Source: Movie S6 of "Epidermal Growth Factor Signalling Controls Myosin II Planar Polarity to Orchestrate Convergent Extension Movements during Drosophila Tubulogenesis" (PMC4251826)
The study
The authors film living Drosophila embryos to ask how cells behave while the renal (Malpighian) tubules change shape in mid-embryogenesis, after cell division has ended, and what EGF signalling does in this.

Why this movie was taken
It tests reduced EGF signalling. The ctB driver expresses a dominant negative EGF receptor in the tubule, acting after tubule cell divisions have ceased. Left: confocal view of an anterior tubule, with nuclei labelled by red Stinger (shown white). Right: 4-D reconstruction of 42 distal cells from manually tracked nuclei; each sphere is one nucleus, coloured by the circumferential row it was assigned to, so colour is not a molecular signal. The star marks the tip cell, at the distal end. Anterior left, dorsal up. Stacks every 45 s; printed clock 25:30 to 231:45 min. Scale bar 10 µm.

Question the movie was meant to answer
How do tubule shape and the relative positions of the coloured cells behave over time when the EGF receptor is blocked?

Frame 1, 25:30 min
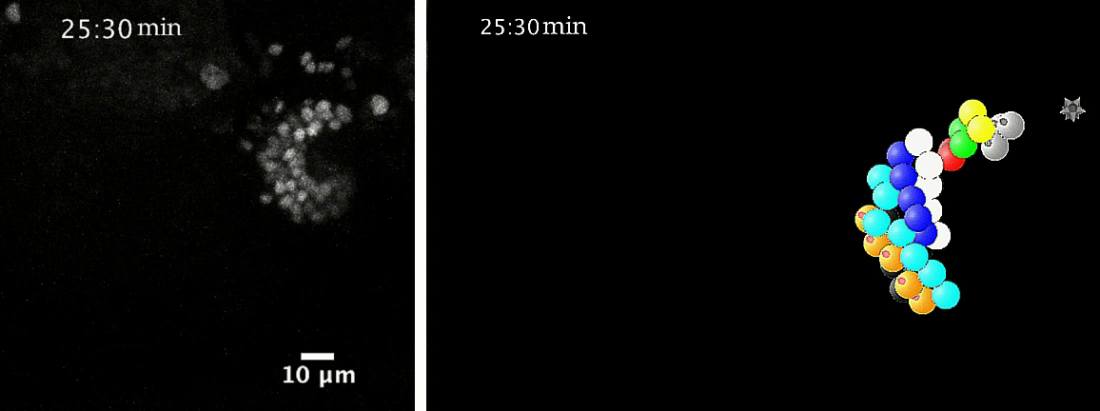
The renal tubule is still a short, broad, curved epithelial tube, before any marked elongation. Stinger-labelled nuclei pack into a crescent several nuclei wide in the confocal view, and the tracked nuclei of each circumferential row still sit together as neighbouring bands, stacked from tip to base, so each band lies across the tube. The tip cell lies beyond the distal end of the tracked group.

The fly embryo's tubules grow out from the hindgut and later work in excretion and osmoregulation. In normal embryos, cell division stops first, and the tube then lengthens and narrows by convergent extension: cells intercalate around the circumference until only about two encircle the lumen. The tip cell and its sibling are known sources of the EGF ligand Spitz during the earlier proliferative phase (PMC3898071). A distal source could also tell cells which way is distal, and so orient the myosin-driven forces that move them between one another.

Dominant negative receptor, expressed after division has ended, should test that later role without simply reducing cell number. If EGF signalling is needed for intercalation, the rows should stay coherent and the tube wide; if not, rows should mix along a lengthening tube. Nuclei report cell position only; membranes, lumen and myosin are unseen.

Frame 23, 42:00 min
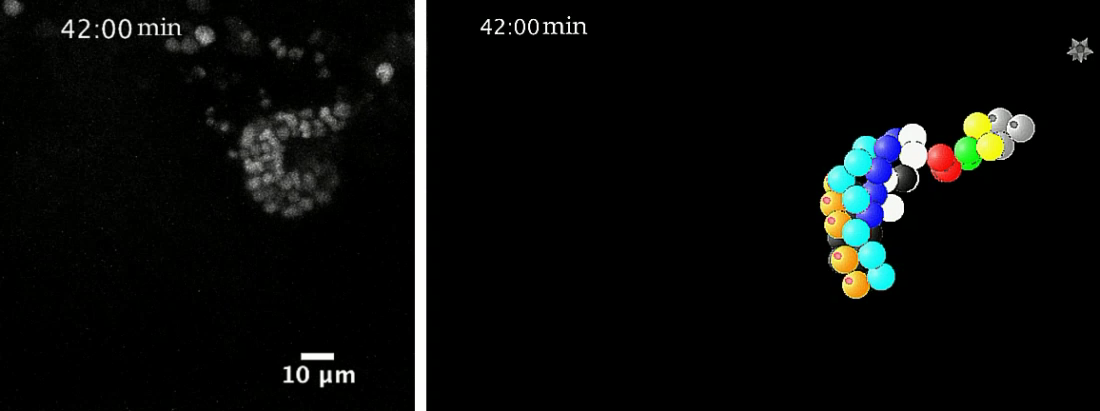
The tubule bends while its cells largely keep their places, and the tip cell moves away from it. The proximal part of the tracked group swings anteriorly, while the most distal row barely moves, so the crescent becomes an elbow with a slender distal arm. The arm lengthens by about a third between its base and its most distal row, which may be early local elongation or the arm swinging into the plane of view. The tip cell drifts dorsally, so its gap from the nearest tracked cell widens by half, from about 11 to 17 µm. Since much of the group moves as a block, some of this probably reflects movement of the gut and surrounding tissue.

The row order from tip to base is retained, and the broadest proximal band keeps nearly its full extent, so intercalation has not visibly narrowed the tube there. A cell from another row does come into view against a mid-tubule row whose cells have spread unevenly; this may be a local exchange, or rotation exposing a deeper nucleus. At this early stage, the coherence fits impaired intercalation but cannot establish it.

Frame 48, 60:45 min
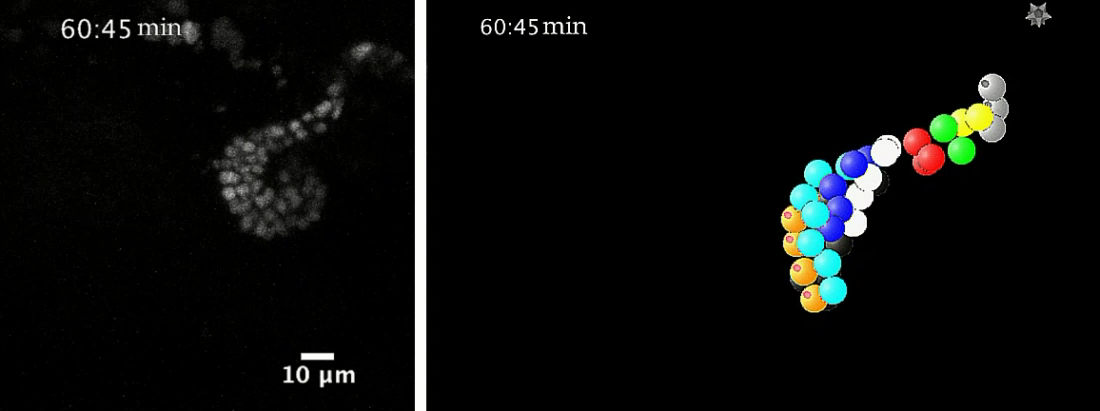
The blocked tubule changes posture more than cell order: its distal arm swings dorsally, mostly after about 51 min, while the whole group drifts anteriorly. The tip cell moves anteriorly and dorsally throughout, ending no farther from the tracked cells in this view, so the arm is not simply being drawn out behind it. Movement of surrounding tissue probably contributes.

Small shifts occur within the slender arm. Its most distal cells regroup from a cluster into a line across the axis, and cells of the next two rows slide until those rows touch and partly overlap. Local neighbour changes may therefore persist, though tilting could mimic some of them.

The proximal rows keep their order and nearly their full width, and Stinger nuclei still pack several abreast there. That fits stalled intercalation in the broad part.

Correction: the foreign nucleus seen in the mid-tubule row is now covered again as that row's cells re-form a line, favouring rotation over exchange.

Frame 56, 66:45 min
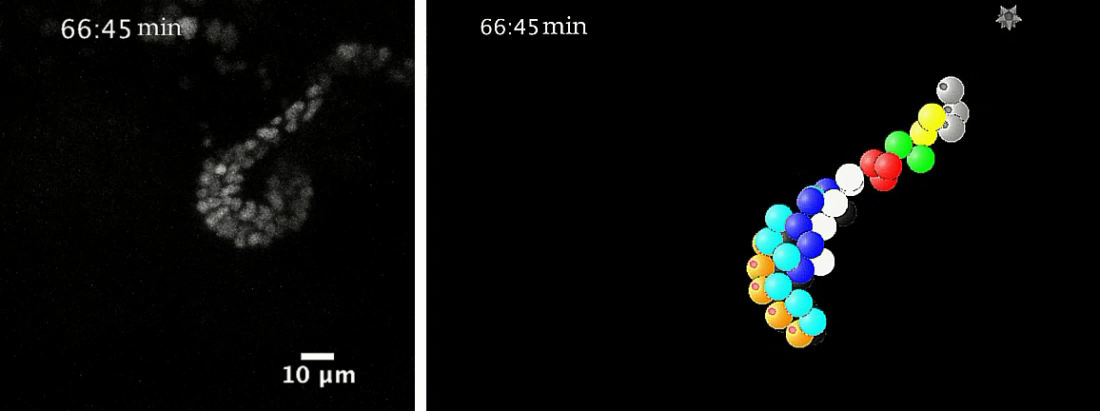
The blocked tubule straightens at its elbow while its cells keep their neighbours. The broad proximal part sinks ventrally as the whole group moves anteriorly, but the distal end stays at about the same dorsal level, so the slender arm is pulled into a steeper, straighter line. This happens gradually throughout the interval. The tip cell also travels anteriorly, more slowly than the distal cells, so the gap between them widens slightly. Part of the shared motion may be carriage by surrounding tissue. In normal embryos the bend is drawn forward by Dpp cues while the tip cell grips successive alary muscles and holds the distal end back (PMC3898071), so a tip-cell anchor could keep this distal end high; no muscle, tether or force is visible here.

Row order is unchanged. A third nucleus emerges from behind its row-mates at the arm's base, more likely through tilting than intercalation. One cell lags ventrally within the first broad row, stretching that row, while the two most proximal bands keep nearly their full extent. The arm lengthens by only about a tenth, so straightening accounts for most of the shape change, and convergent extension of the broad part remains undetectable.

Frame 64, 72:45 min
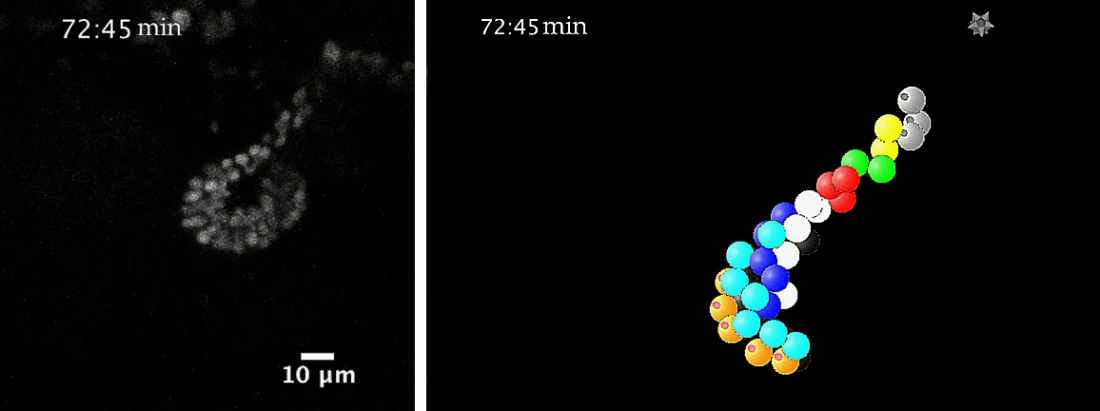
The blocked tubule is mostly being carried anteriorly and ventrally, and its broad part bends further as it goes. The most proximal cells lag behind the anterior drift, so the ends of their rows curl posteriorly, and the Stinger-labelled nuclei form a tighter hook. The slender arm lengthens by less than a tenth because its base sinks ventrally faster than its distal end, and the tip cell again falls slightly behind. Passive stretching or tilting could explain this, since the arm's rows keep their order.

One nucleus of the second most proximal row, previously almost hidden behind a cell of the next row distally, moves in front of it at about 70 min and stays there. The abrupt switch in depth order, with little sideways travel, fits slight rotation. Its separation from most of its row-mates could still reflect some local interdigitation. Elsewhere the broad bands keep their order and extent, so any intercalation has not narrowed the tube.

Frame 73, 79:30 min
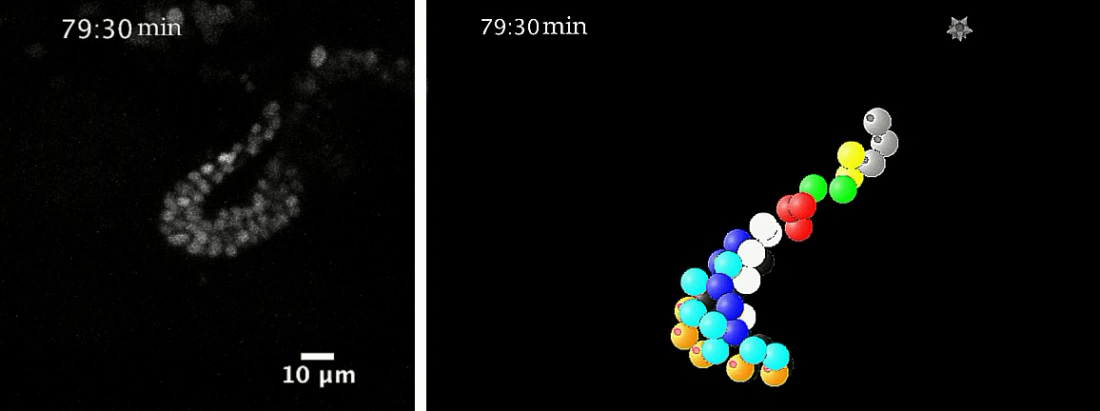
The bend of the blocked tubule advances anteriorly while its proximal end lags, so the tube opens from a rounded hook into a longer hairpin. The tracked cells steadily travel anteriorly and ventrally, but those at the posterior ends of the two broadest proximal rows move only about half as far or less. A gap opens gradually among the second most proximal row's cells, and the most proximal row also spreads. Pulling between moving and lagging tissue probably contributes. The row ends now curl along the curved limb, however, so the spreading is partly along the tube, and stretch, unbending and slight intercalation cannot be told apart from it. Stinger nuclei remain several abreast.

The distal arm lengthens by only about 7%, with its rows still in order, so slight stretch or tilt could suffice. Its end now sinks with the rest, weakening the earlier suggestion that it is held in place. The tip cell lags further, widening its gap from the tracked cells by about a fifth.

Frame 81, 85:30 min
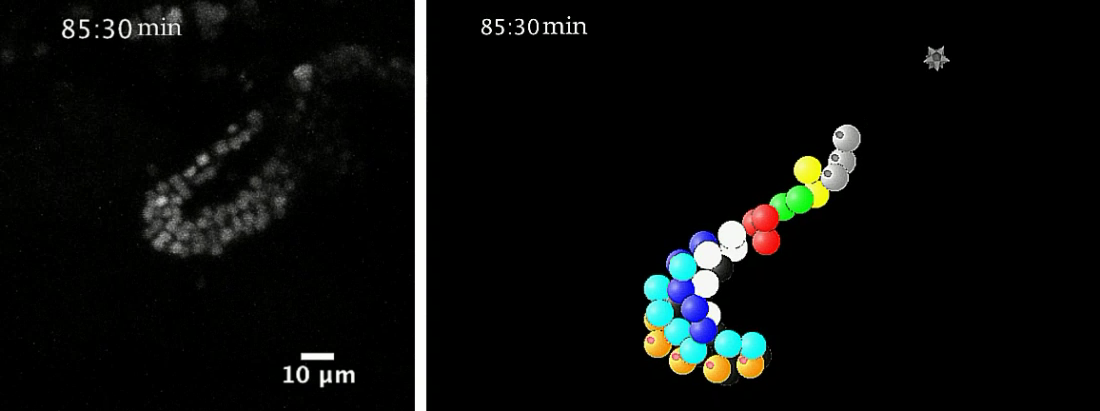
The distal arm of the blocked tubule now advances a little faster than the bend, and its hairpin narrows as that limb sinks toward the proximal one. The broad part barely sinks, and the posterior ends of its two most proximal rows rise slightly while moving nearly as far as the bend. Stinger nuclei outline a longer, tighter loop, still several abreast, but the proximal limb is now about 14-15 µm across in projection, against about 16 µm at the start of the interval. Folding and transport dominate, yet slight narrowing of the tube, or a turn of its cross-section, may be under way.

The slender arm stops lengthening and shortens by a few percent. The tip cell now sinks faster than the distal cells, slightly closing its gap. This weakens the idea of sustained stretch, and suggests that earlier lengthening partly reflected posture. Gaps within the broadest rows also stop widening.

In the arm, the two cells of the third row draw together and align more along the axis, while the most distal cells straighten into a file. These may be local rearrangements, or twisting. One nucleus in the second most proximal row slips behind its neighbours after about 83 min with little sideways travel, again favouring rotation. Row order holds.

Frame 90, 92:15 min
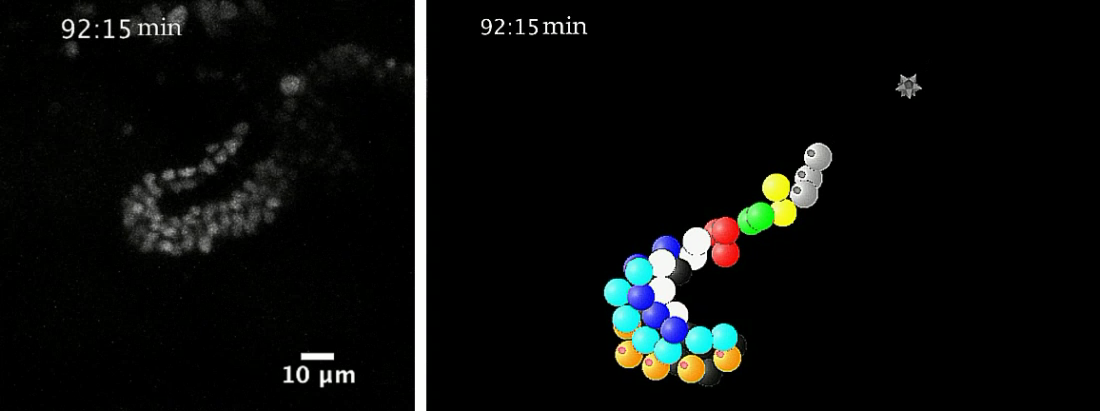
The blocked tubule's bend advances steadily anteriorly while its two ends lag, so the hairpin lengthens and closes with almost no thinning of the tube. Cells at the bend travel about half as far again as the most distal or most proximal ones. Leading with the bend is normal for anterior tubules, where only those cells respond to Dpp from neighbouring tissues (PMC2941037), so this behaviour seems to survive the EGF receptor block. The slender arm swings flatter because its tip sinks more than its base, while the posterior ends of the broad rows rise. The arm's length changes by only a few percent, and the proximal limb stays about 14 µm across.

Uneven advance also deforms rows. The row at the arm's base bows toward the bend, and one of its cells moves slightly away from its row-mates along the axis. This could be limited intercalation, but folding would do the same, and overall row order holds.

The third row's two cells now nearly overlap in projection, so they probably lie at different depths. That makes twisting a better explanation than local rearrangement there. The tip cell again closes slightly on the group, giving no sign that it is pulling the arm out.

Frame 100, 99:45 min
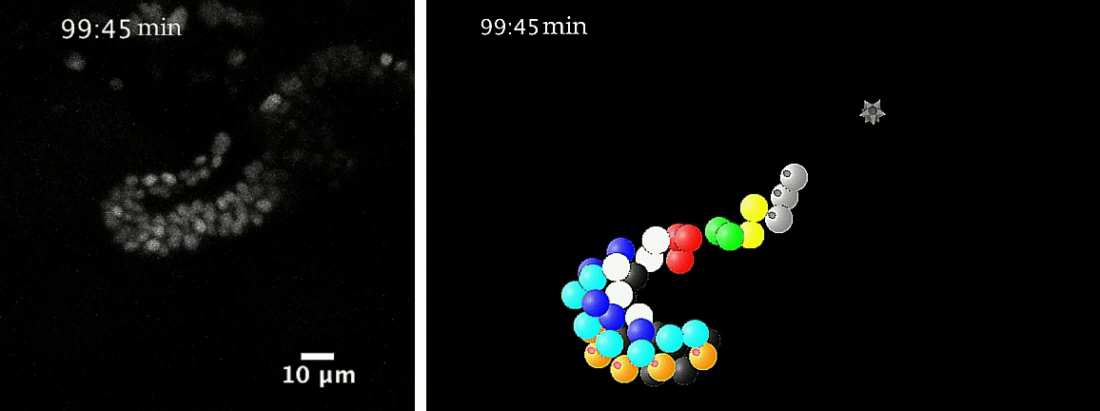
The blocked tubule keeps sliding forward bend first: cells at the bend advance about one and a half times as far as the most distal cells, while the posterior ends of the broad rows also lag. The distal end sinks but the arm's base hardly does, so the arm flattens and the hairpin closes further. Stinger nuclei remain several abreast in the proximal limb, which thins only slightly, to between 13 and 14 µm, so folding and transport are still the main changes.

The speed difference spreads cells locally. In the broad part, gaps open side by side in two adjacent rows, just where the fast bend meets the lagging limb, without clear mixing of the rows. The arm lengthens by about 4%, mainly as its third and fourth rows draw apart. Stretch between fast and slow regions probably explains both, though tilt could contribute.

The third row's two cells, nearly superimposed before, slide partly apart again, which fits twisting. The tip cell closes on the group by about a tenth, so towing by it remains unlikely.

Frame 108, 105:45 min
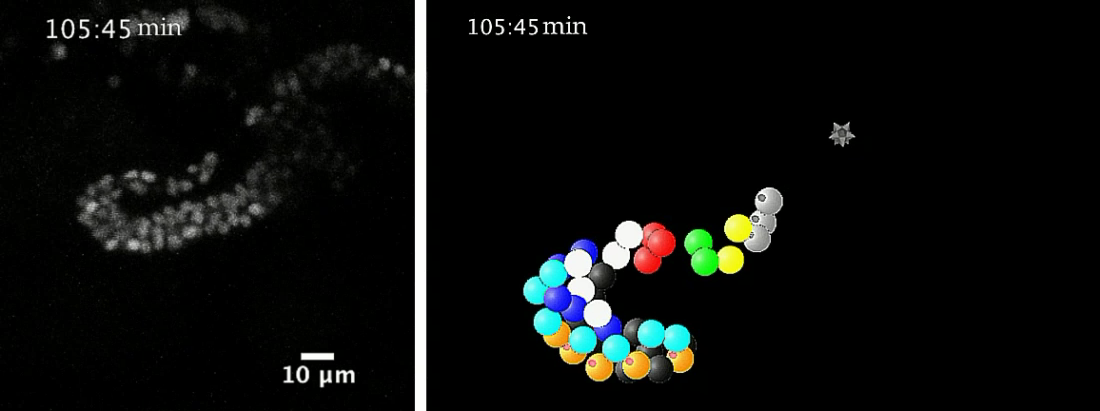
The blocked tubule keeps sliding anteriorly bend first, and the uneven advance draws out its broad part. Cells at the bend travel about 6 µm for every 3 to 4 covered by the distal cells and the posterior ends of the broad rows. One proximal row therefore lengthens by roughly a sixth in projection, its gap widens, and deeper nuclei show through. That row now runs partly along the limb, so stretch or unbending could lengthen it, but so could cells interleaving along the tube. Stinger nuclei are still several abreast, yet the limb has thinned a little again, to about 13 µm, so slight convergence cannot be excluded.

The distal arm swings flatter as its end sinks while its base holds level, with almost no change in overall length. Its third row's two cells slide apart across the axis and the second row also spreads, opposite to single-file intercalation, so the arm is probably twisting. In the bend, a cell of the first broad row comes in front of its neighbour at about 103:30 with little sideways travel, again suggesting rotation. Row order holds, and the tip cell closes only slightly.

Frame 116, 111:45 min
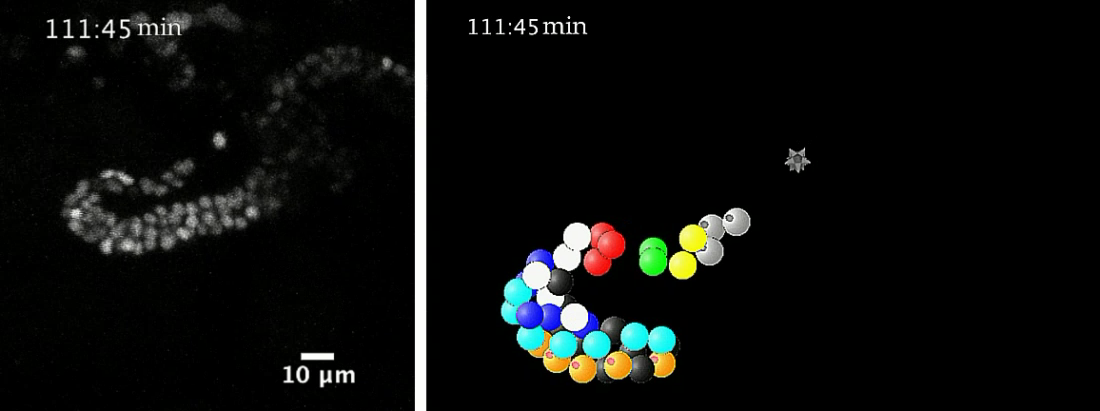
The distal arm of the blocked tubule is now catching up with its bend, reversing the earlier pattern. Arm cells advance about twice as far as the front of the bend, and nearly three times as far as the posterior ends of the broad rows. The tip cell speeds up with the arm. Cells on the dorsal side of the bend travel forward and ventrally around the curve, so the hairpin is being reshaped. The broad rows keep their order and stop lengthening, and Stinger nuclei lie about three abreast in a limb of much the same width. Part of their earlier spread was therefore probably strain from uneven movement.

One most distal cell gradually falls behind its two row-mates, changing that row from a line across the arm to a group staggered along it. This could be local intercalation; tilting could also produce it. The third row's two cells nearly overlap again, supporting repeated twisting. The tip cell closes on the group by about a tenth, and an isolated bright Stinger nucleus beyond the arm is probably its nucleus. In normal embryos the tip cell lets go of one alary muscle and springs forward to the next (PMC3898071). Such a release could explain the catch-up; pulling through the tissue or outside carriage could too, and muscles and forces are unseen.

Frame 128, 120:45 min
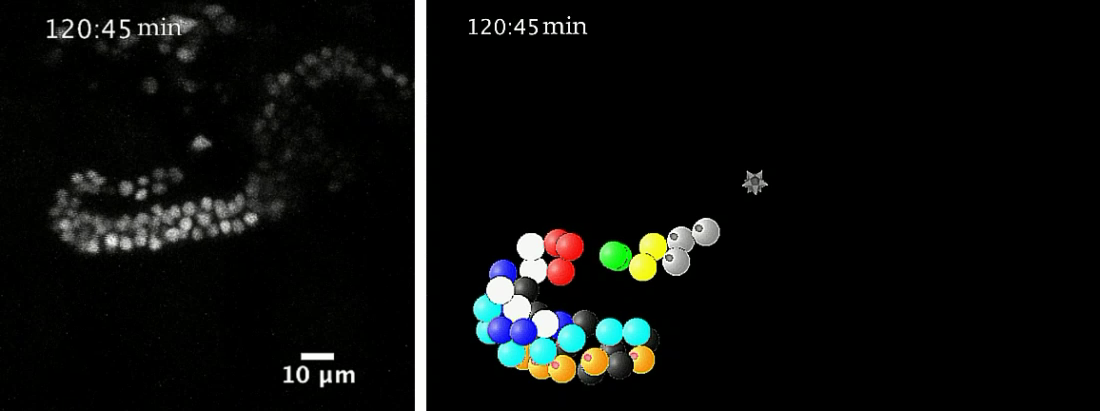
The distal arm of the blocked tubule completes its catch-up, then slows. Most of its anterior movement falls before about 116 min; after that the arm advances no faster than the bend and broad part, which move more steadily. The tip cell makes the same surge, at about 1.2 to 1.4 µm per minute, and then drops to roughly a third of that speed. A shared surge and sudden stop would fit the tip cell releasing one anchor and catching another, as it does on alary muscles in normal embryos (PMC3898071), but contacts and forces remain unseen.

Cells at the arm's base outrun the most distal ones, so the arm lengthens by roughly a tenth, and they move ventrally while the posterior broad rows rise slightly. The hairpin therefore narrows, while the limb itself stays about 12 µm across, with row order unchanged.

The third row's two cells become almost superimposed, and in the broad part two nuclei of adjacent rows swap depth and swap back by about 119 min, so the tube is probably rocking rather than exchanging cells. The most distal row keeps its stagger without extending it, leaving limited intercalation possible there. The tip cell closes its gap by about a fifth, again arguing against its drawing the arm out behind it.

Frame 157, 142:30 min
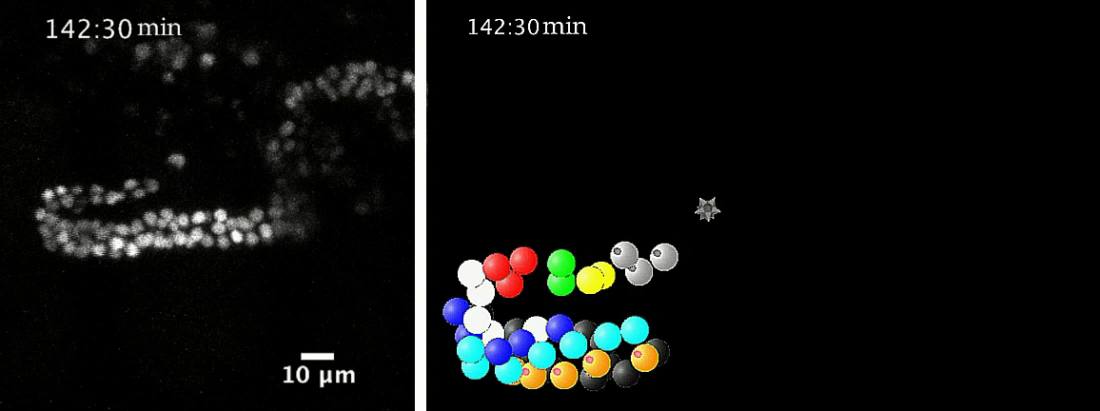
The blocked tubule's distal arm now feeds anteriorly into the bend, fastest after about 135 min. Arm cells and the tip cell advance about 8 to 9 µm and the bend's front about 5, while the posterior ends of the broad rows barely move. Bend cells turn ventrally and the hairpin closes, so the bend is shifting toward the distal end of the tube. In other work the bend shifts this way when the tip cell loses its anchorage (PMC3898071); weak anchorage, or an arm too short to reach back to its anchor, could therefore contribute here. Stinger nuclei lie two or three abreast in the limb, which thins only slightly, to under 12 µm.

The arm also rotates about its long axis. In its three most distal rows, nearer cells rise relative to deeper ones: the third row's overlapping pair opens across the axis, while the second row's pair closes up. This shared turn explains both better than separate neighbour exchanges. At the arm's base, the fourth row spreads slightly lengthwise, so limited intercalation remains possible.

The broad rows run largely along the limb, and one lengthens by about a tenth. Stretch or slow interleaving could do this; their preserved order favours stretch.

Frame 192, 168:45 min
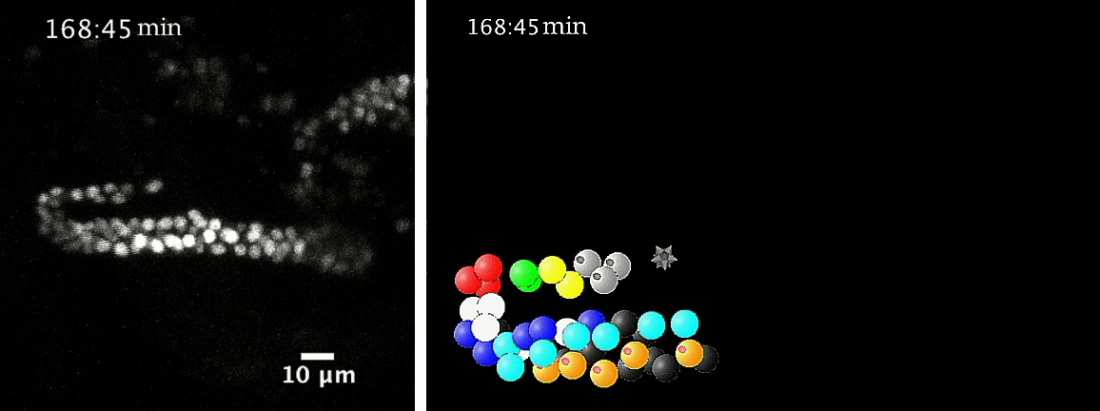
The blocked tubule now feeds cells around a nearly stationary bend: the arm moves anteriorly while the broad limb slides posteriorly. The posterior ends of the broad rows, which had lagged, retreat about 8 µm, steadily after about 138 min and throughout this interval. The arm advances 5 to 7 µm, mostly before 156 min, then stalls. Traction on the proximal tube, perhaps from gut movement, could produce this; lengthening of the limb itself could also push its ends apart. The source is unseen.

Rows entering the bend are drawn out along the limb, the row just proximal to the arm by nearly half. The broadest lengthens by about a tenth, with row order held. The limb, two or three Stinger nuclei across, stays between 11 and 12 µm wide, so it lengthens with little convergence. This favours stretch over convergent extension, though slight intercalation cannot be excluded.

The arm shortens by nearly a tenth. Its third-row pair closes as the second-row pair opens, reversing the previous turn. The tip cell sinks into line with the arm, closing its gap by about a quarter. The most distal row's stagger and the fourth row's lengthwise spread have both shrunk, weakening the suggestion of intercalation there.

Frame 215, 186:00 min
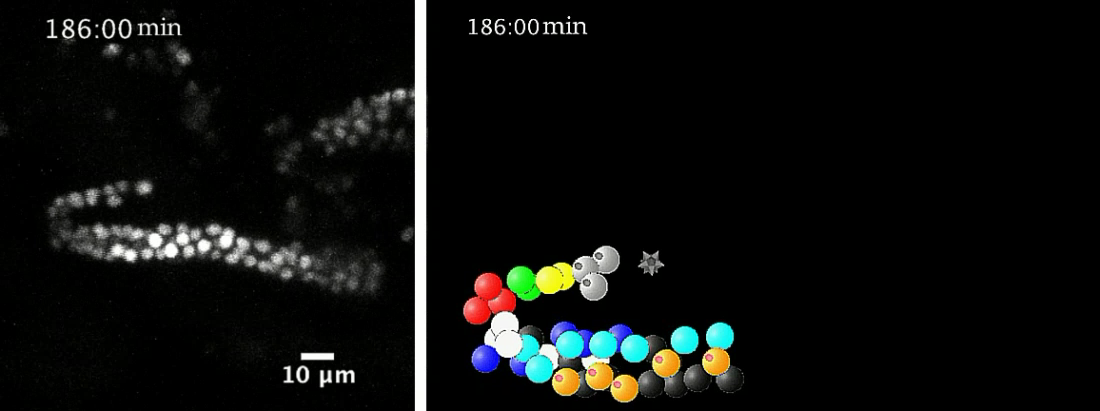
The blocked tubule's bend, stationary in the last interval, is now dragged posteriorly and ventrally with its broad limb. The limb's posterior end retreats steadily by about 5 to 6 µm and the bend by about 2. This supports traction on the proximal tube, though its source remains unseen.

The arm does not follow as a block. Its base sinks strongly and shifts posteriorly while its distal end and the tip cell drift slightly anteriorly, so the arm tilts and shortens by nearly a tenth. The hairpin opens distally. Compression or tilting could explain this; convergent extension should lengthen the arm.

The second-row pair closes while the third-row pair opens, so the arm has twisted back again. The most distal row spreads across the axis, opposite to single-file intercalation.

The broad rows lengthen by less than a tenth and keep their order, with two or three Stinger nuclei across a limb still about 11 µm wide. In mid-limb, cells of one row slip behind those of the next, which could be rotation or limited interdigitation.

